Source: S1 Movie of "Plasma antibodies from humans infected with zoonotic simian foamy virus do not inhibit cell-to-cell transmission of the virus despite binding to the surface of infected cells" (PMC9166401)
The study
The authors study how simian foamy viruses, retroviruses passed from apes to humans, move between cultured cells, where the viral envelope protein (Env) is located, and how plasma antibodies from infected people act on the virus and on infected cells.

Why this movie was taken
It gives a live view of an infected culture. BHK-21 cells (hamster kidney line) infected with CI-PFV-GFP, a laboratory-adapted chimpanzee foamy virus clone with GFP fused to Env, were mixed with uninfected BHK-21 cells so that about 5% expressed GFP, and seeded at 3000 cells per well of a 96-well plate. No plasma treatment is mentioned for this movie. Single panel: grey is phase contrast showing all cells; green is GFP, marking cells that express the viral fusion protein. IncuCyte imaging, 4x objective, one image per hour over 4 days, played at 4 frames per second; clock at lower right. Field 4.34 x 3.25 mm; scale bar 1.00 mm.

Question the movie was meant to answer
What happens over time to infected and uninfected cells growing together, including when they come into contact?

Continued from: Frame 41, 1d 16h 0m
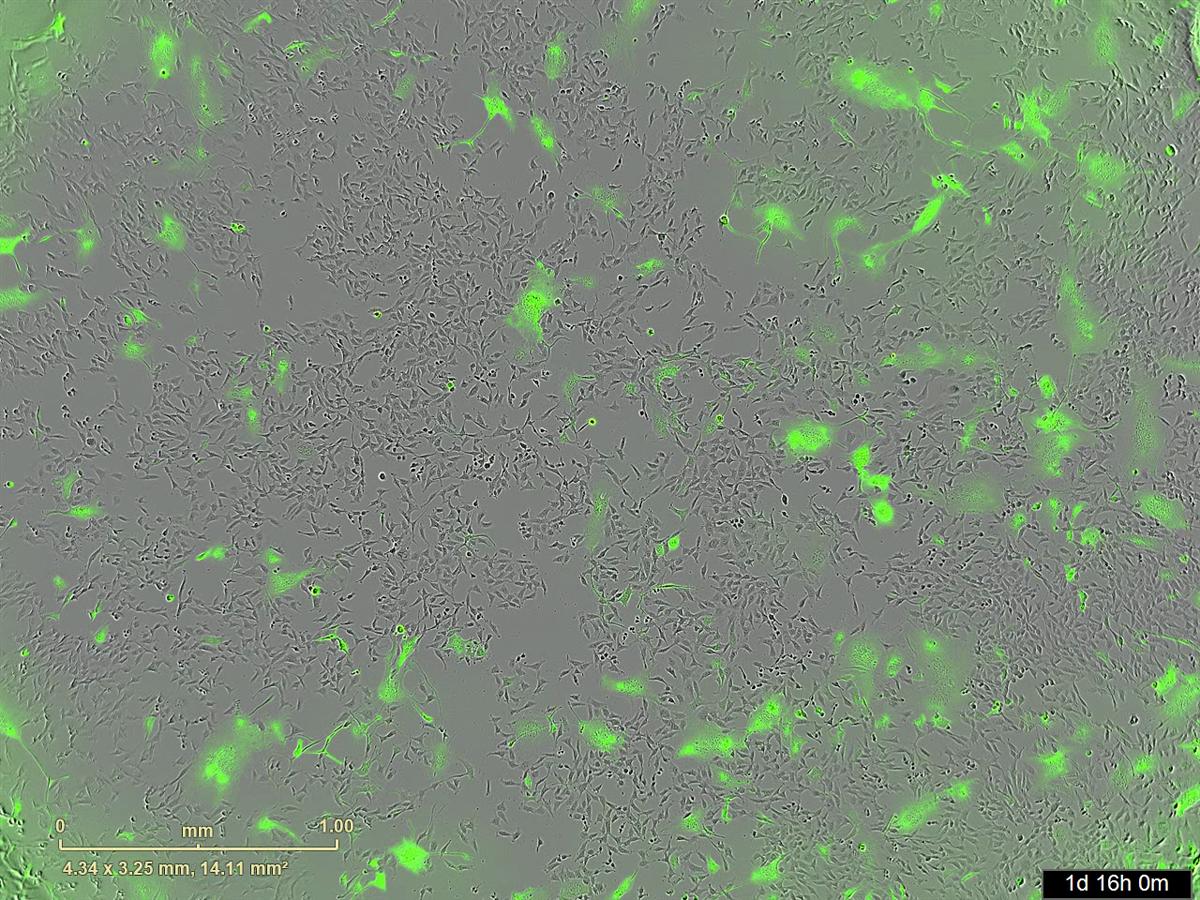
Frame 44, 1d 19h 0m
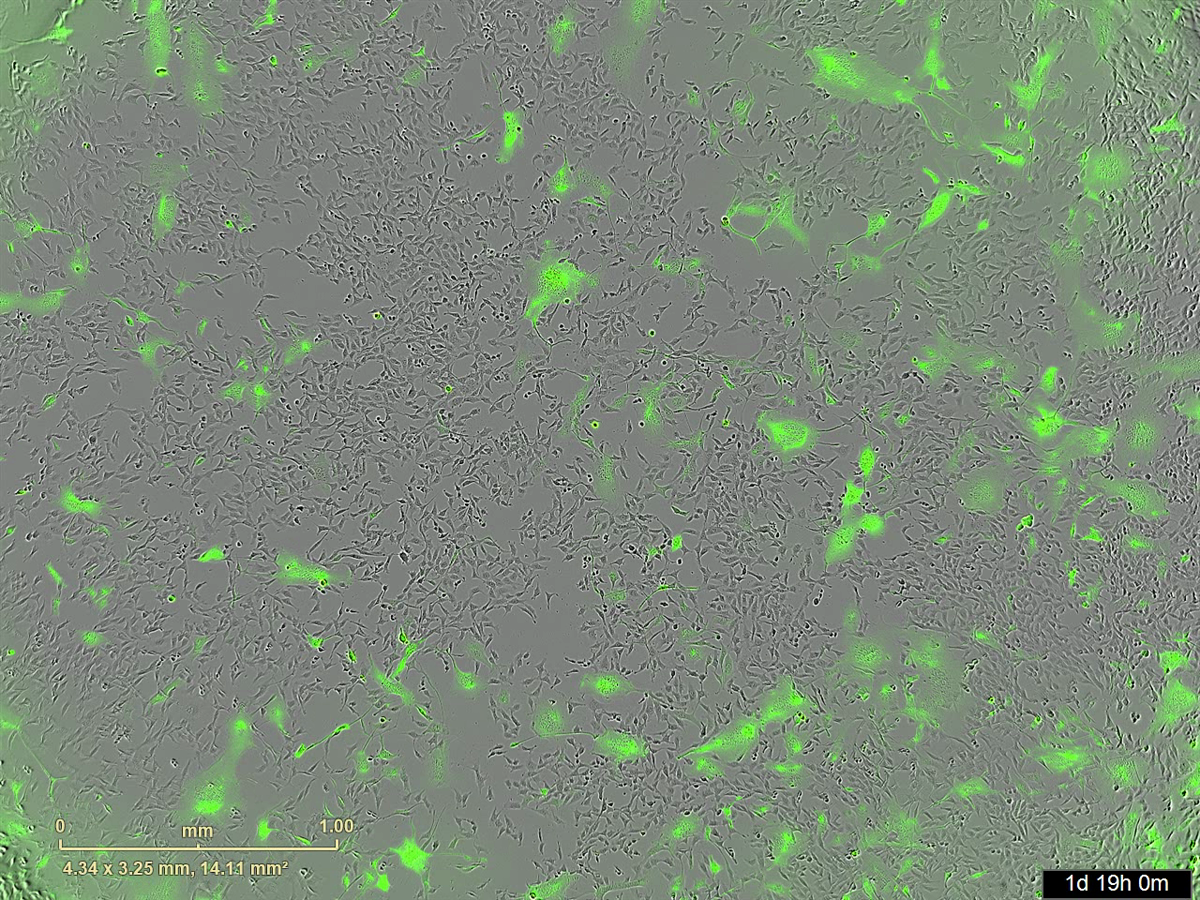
Env-GFP now gives the clearest sign yet of fusion by content mixing. In the chain beside the angular syncytium, the lowest bright body drifts toward a very dim, flat positive cell. Between 1d 18h and 1d 19h a broad, moderately bright body appears where that dim cell lay, joined to the bright one. New Env synthesis could hardly brighten it so quickly. Probably a fusion pore opened and Env-rich cytoplasm and membranes flowed across, although contraction of the dim cell could also concentrate its signal.

Near the lower edge, two elongated syncytia press end to end, but a narrow neck still marks the junction, so this is close contact rather than demonstrated fusion.

My candidate pair toward the right edge now looks weaker: one member remains compact and bright while the other stretches away dimmer, so their contents have probably not mixed.

Elsewhere, large syncytia keep crawling and changing shape, and the central one draws out a tail. Negative cells continue to crowd around them.

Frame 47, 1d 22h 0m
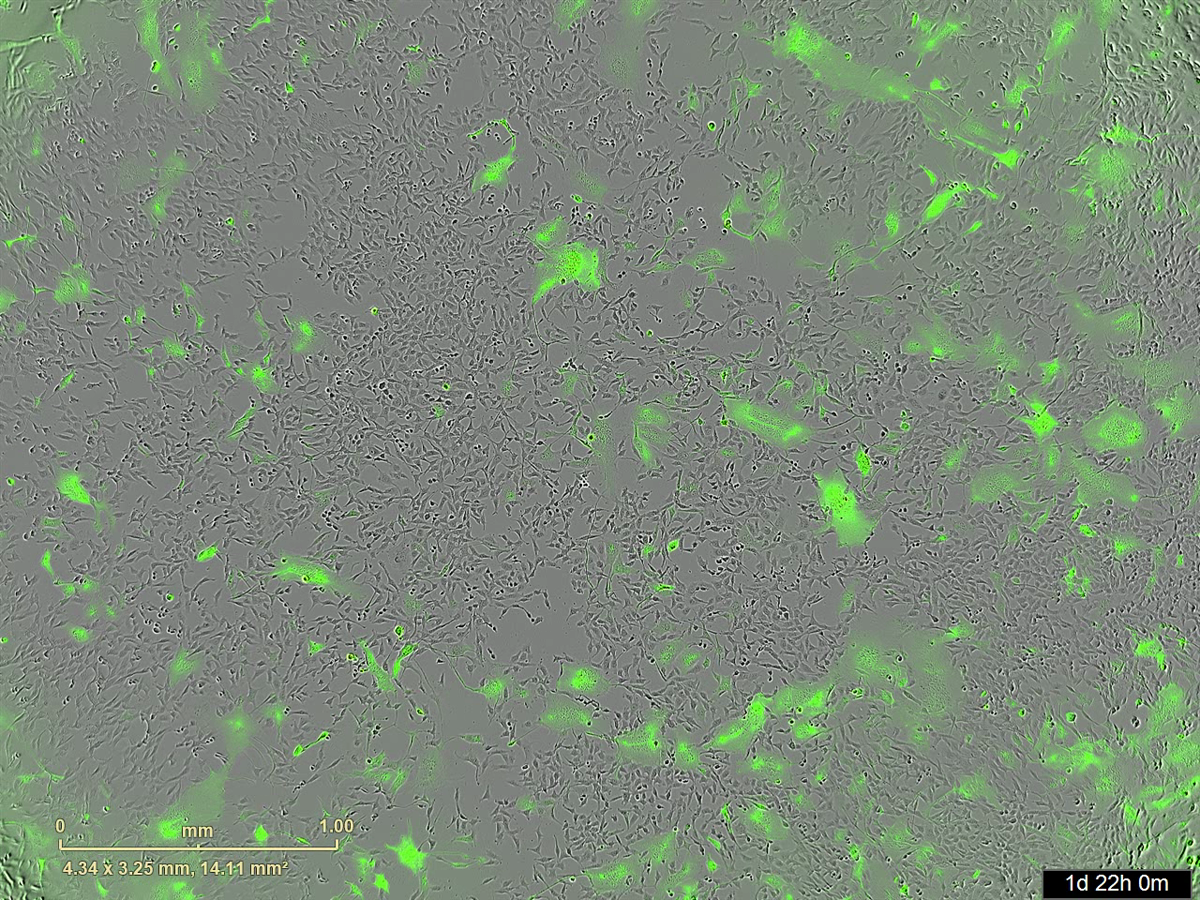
Env-positive bodies now reorganize quickly once they draw together. In the chain beside the angular syncytium, the three lower bodies collapse together by 1d 20h, then form a single elongated body with a bright upper part and a broad, dimmer foot. Fusion pores may have opened and widened, letting a shared cytoskeleton pull the parts into one mass and then spread it. The uneven signal may reflect a thick centre and thin lamella, incomplete mixing, or partners that are only pressed together. The small body above stays compact and separate.

Toward the right edge, the dimmer member of my candidate pair joins the mottled neighbour on its other side, and by 1d 21h–22h they form one broad, rounded body, another likely fusion. Its bright, star-shaped former partner remains distinct, so contact alone is still insufficient.

Near the lower edge, the two elongated bodies that pressed end to end keep separate outlines. The angular syncytium has elongated, while surrounding negative cells remain mostly intact.

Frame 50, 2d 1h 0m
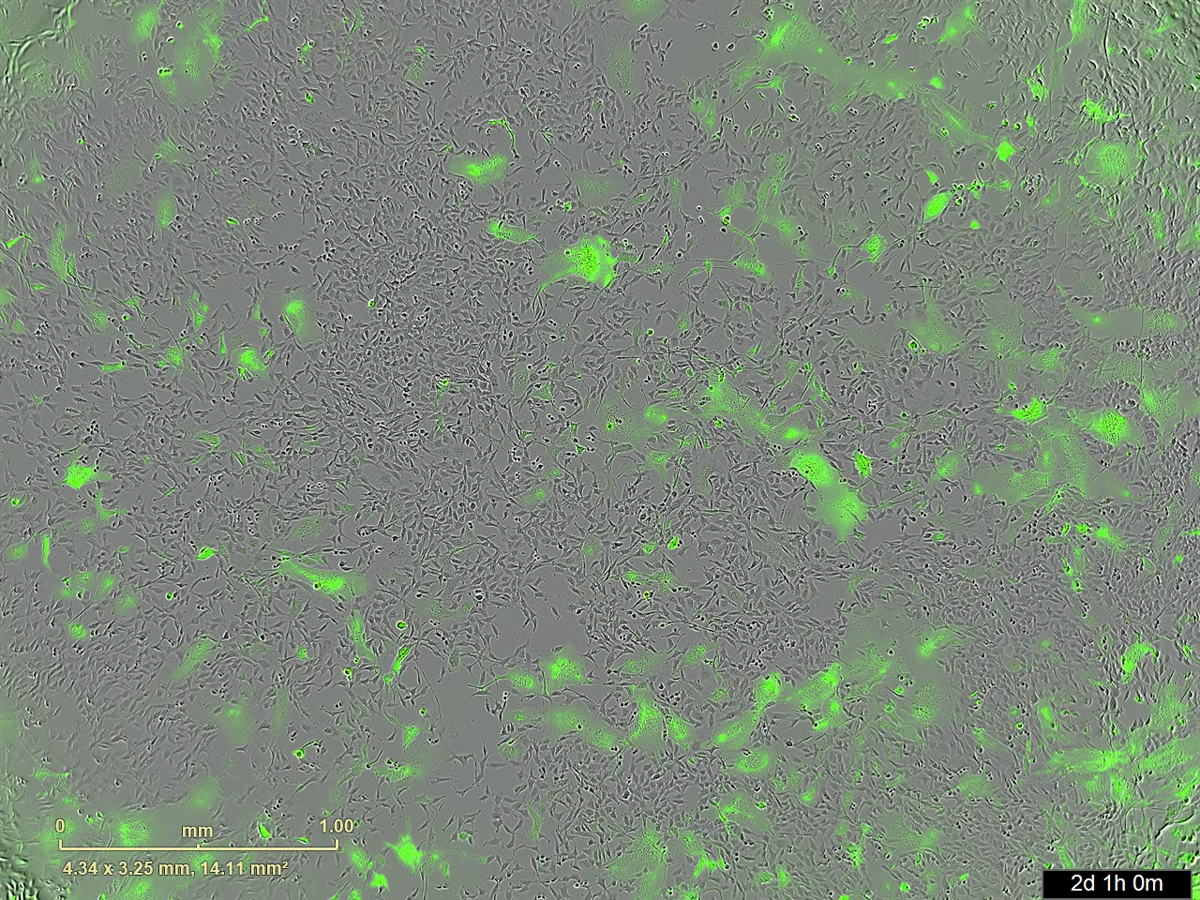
Infected cells are again touching and parting more than enlarging, so contact between two Env-positive bodies is a poor predictor of completed fusion. The elongated body formed from the chain develops a waist by 2d 0h, leaving a bright oval lobe above a dimmer, star-shaped foot, while its total Env-GFP changes little. Unmixed partners may only have pressed together, or a syncytium may be pulling itself apart through contractility. Beside the central syncytium, a smaller positive crawls away intact, so their membranes probably never merged. Near the lower edge, an elongated body that had been continuous for many hours also narrows at its middle into two lobes, which favours self-division by tension in at least some syncytia.

Contraction is also spreading. In the upper right, two tapered positives shorten into compact, bright bodies, and toward the right edge the star-shaped cell and its rounded neighbour tighten. Lost adhesion or cytoskeletal stress could explain this, but death is not shown. Meanwhile the angular syncytium stretches and dims, probably as it flattens. Most negative cells still look healthy.

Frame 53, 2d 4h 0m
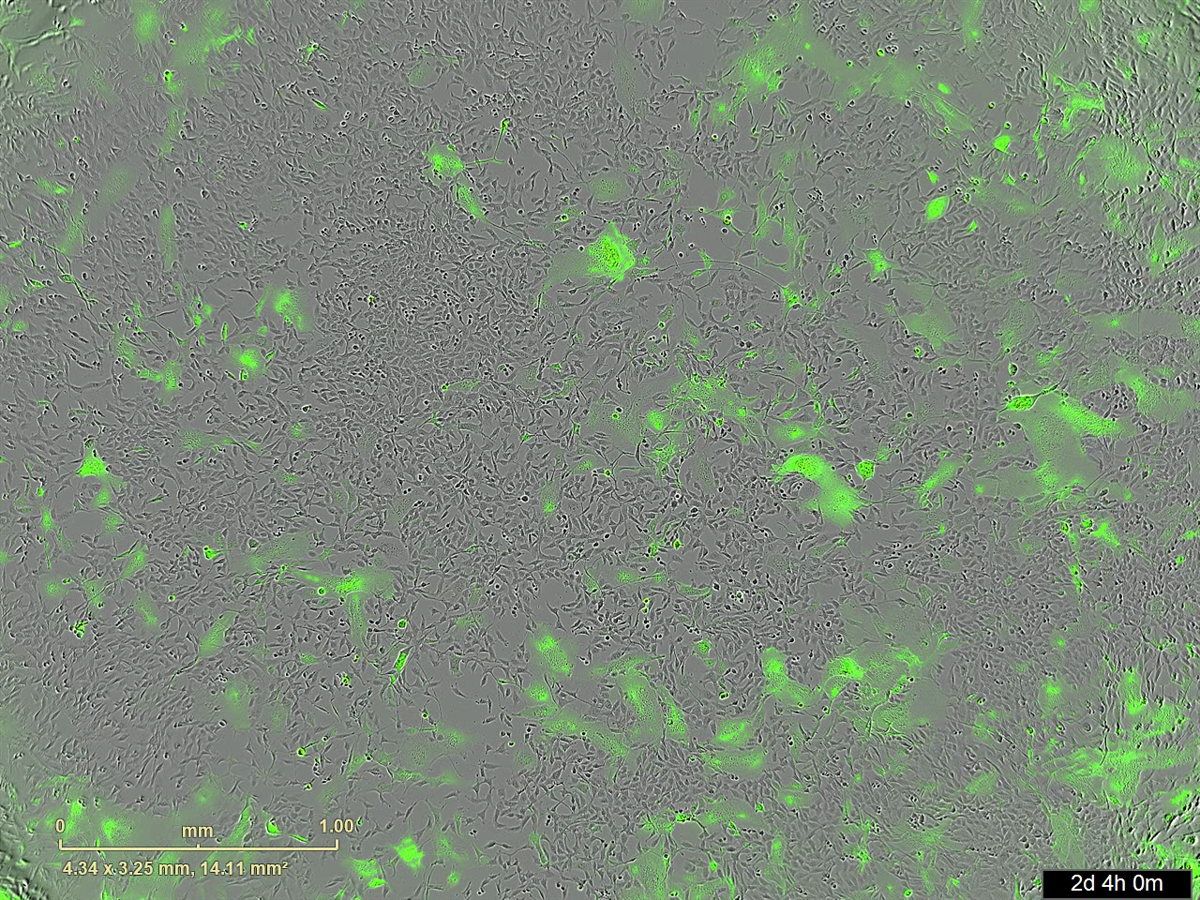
Large syncytia are remodelling quickly, and dim, flat Env-positive sheets now look like the most active partners. Near the lower right, a bright body moves into a broad, faint sheet over the first two hours; by 2d 4h an elongated positive on the sheet's far side has lost its separate outline. Fusion into one syncytium would explain this, although overlapping cells remain possible.

Toward the right edge, the rounded positive stretches into a long band against another sheet, which becomes more evenly Env-positive. Env may be passing between them, or the sheet may be pulling itself thicker. The rounded body's contraction was therefore reversible, not evidence of decline. Its star-shaped neighbour keeps a sharp edge and bright signal, so its contents have probably not mixed.

The chain-derived pair stays joined while its upper lobe bends and extends. Its persistent brightness difference leaves incomplete fusion unresolved. The central syncytium shortens its tail and crawls forward. Negative cells remain mostly intact.

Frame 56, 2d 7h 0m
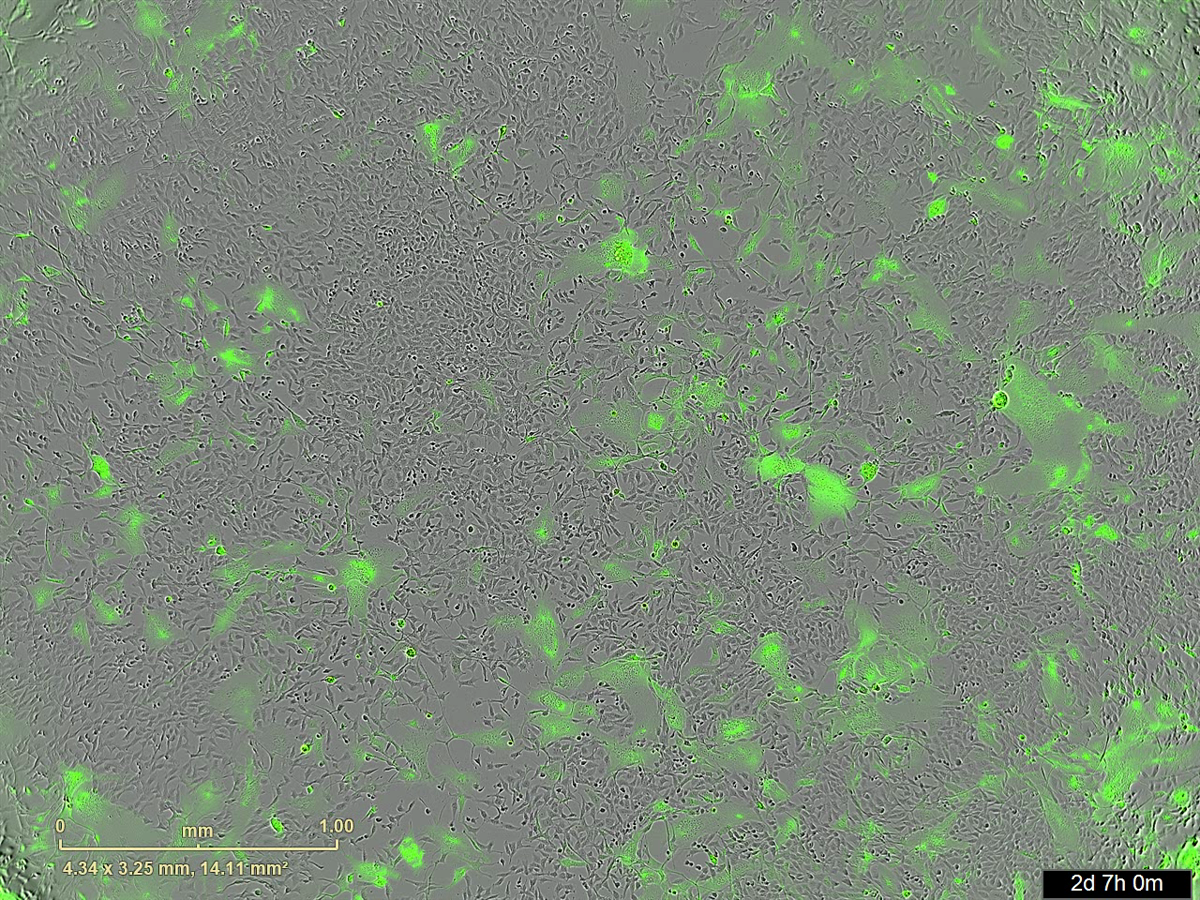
Env-GFP is evening out across the largest bodies, the strongest sign yet that some contacts have become open syncytia. Toward the right edge, the bright band loses its boundary with the flat sheet by 2d 5h–6h, leaving one nearly uniform body about half a millimetre long. Shared cytoplasm and membranes explain this better than overlap, though flattening of the band could contribute. Its star-shaped neighbour instead rounds into a compact, mottled, sharply bordered sphere. It has probably lost adhesion, perhaps through stress or early death, but earlier rounded cells respread.

The chain-derived pair becomes similarly bright in both lobes, then narrows to a thin neck by 2d 7h. Contents may have mixed before contractility pulled the lobes apart, but two cells that only touched remain possible. In the lower-right sheet, the bright body loses its compact shape and splays into streaks, consistent with fusion followed by cytoskeletal remodelling. Negative cells away from these bodies still look mostly intact.

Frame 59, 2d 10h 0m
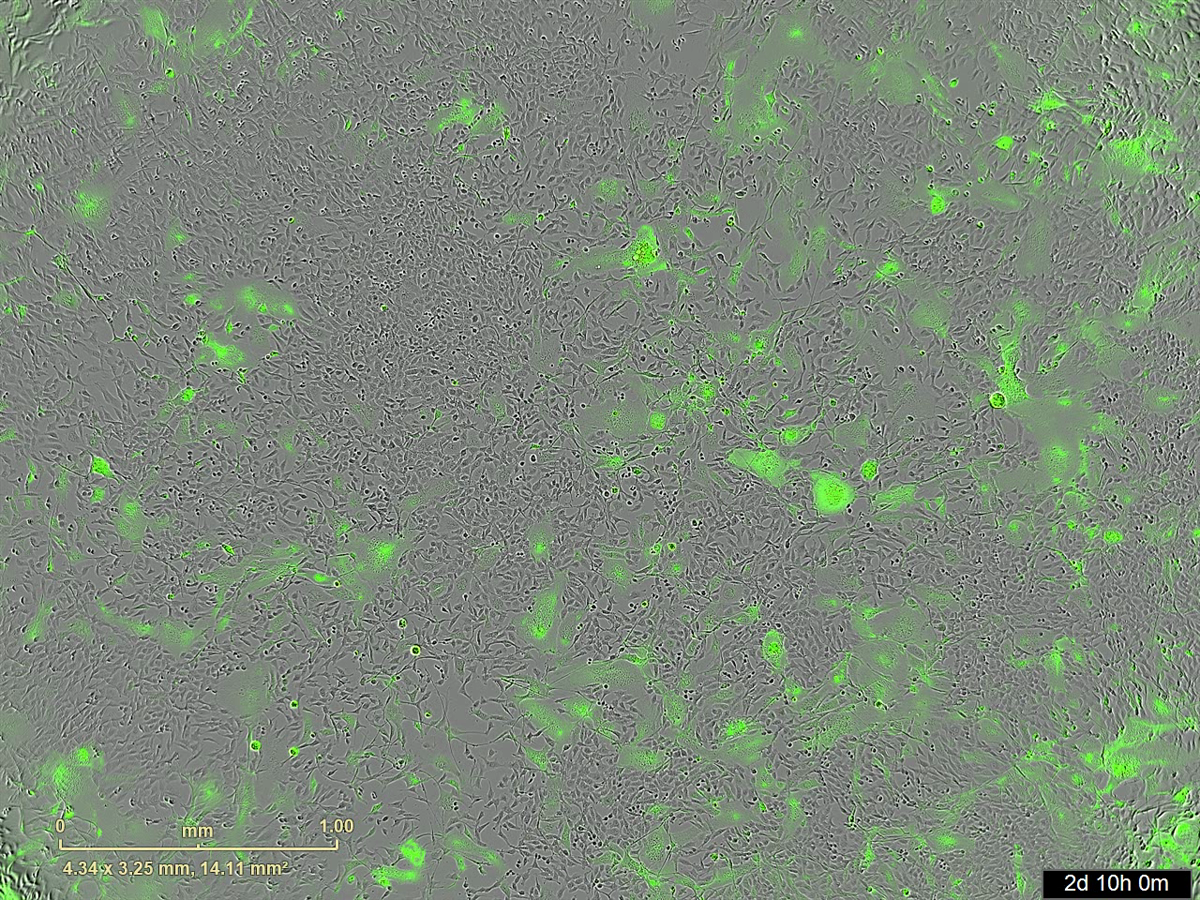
Large syncytia are losing their even, spread form as parts of them contract and others thin, suggesting that cytoskeletal tension now reshapes them more than new fusion does. Toward the right edge, the upper part of the half-millimetre body draws into a narrow, bright, mottled band by 2d 9h, while the sheet beside it stays broad and dim. A fused body can contract locally, but closely apposed cells could also have looked uniform for a while. The adjoining sphere stays rounded for all three hours without breaking up, so it is probably stressed, but not demonstrably dead.

The chain-derived lobes pull apart between 2d 8h and 9h; the lower rounds up brightly and the upper flattens. Three bodies entered this mass and only two leave it, so at least one merger has probably held. In the lower-right sheet, the bright streaks fade into a more even, dimmer signal, consistent with Env dispersing through shared cytoplasm and membranes or with thinning.

Above the well's centre, small clear spheres appear inside the granular core of the large syncytium by 2d 10h. They are probably early vacuoles, the change for which foamy viruses are named. Negative cells remain dense and mostly intact.

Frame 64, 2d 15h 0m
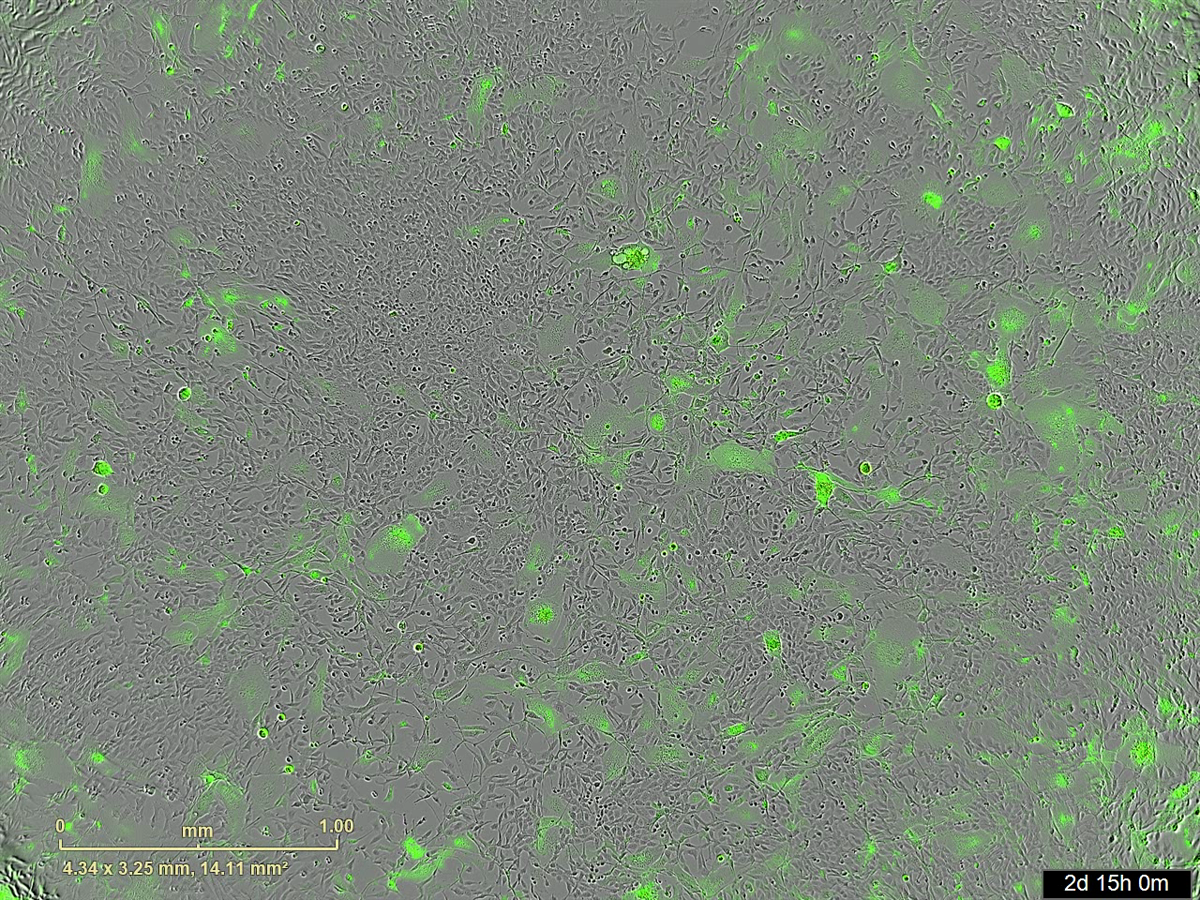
Contraction and vacuolation now dominate, with several large Env-positive bodies pulling inward. The lower chain-derived body shrinks steadily from a broad disc to a compact, mottled mass by 2d 13h. An elongated positive beside it draws out, leaving thin strands between them by 2d 15h. Failing adhesion with continued actomyosin tension would explain this; the strands could be retraction fibres or a cytoplasmic bridge, so they do not prove fusion.

Above the well's centre, the large syncytium loses its spread margins from 2d 12h while clear spheres swell inside its outline, until by 2d 15h several crowd its granular core. Their position within the cell makes them vacuoles rather than surface blebs. In other cultures, foamy viruses kill most cells through syncytium formation and vacuolization [PMC3185757], so this is probably viral injury, though not yet death. Near the right edge, the narrow band shortens into an oval, while the adjoining sphere remains rounded.

Other bodies, including the lower-right sheet, keep a granular Env-bright centre within a thin, dim periphery, perhaps ER and nuclei gathered centrally. The area held by large Env-positive bodies falls by almost half in these five hours, through contraction, thinning, reduced synthesis or loss of cells. Negative cells remain mostly intact, though sparser than in the paper's uninfected BHK-21 well at the same time.

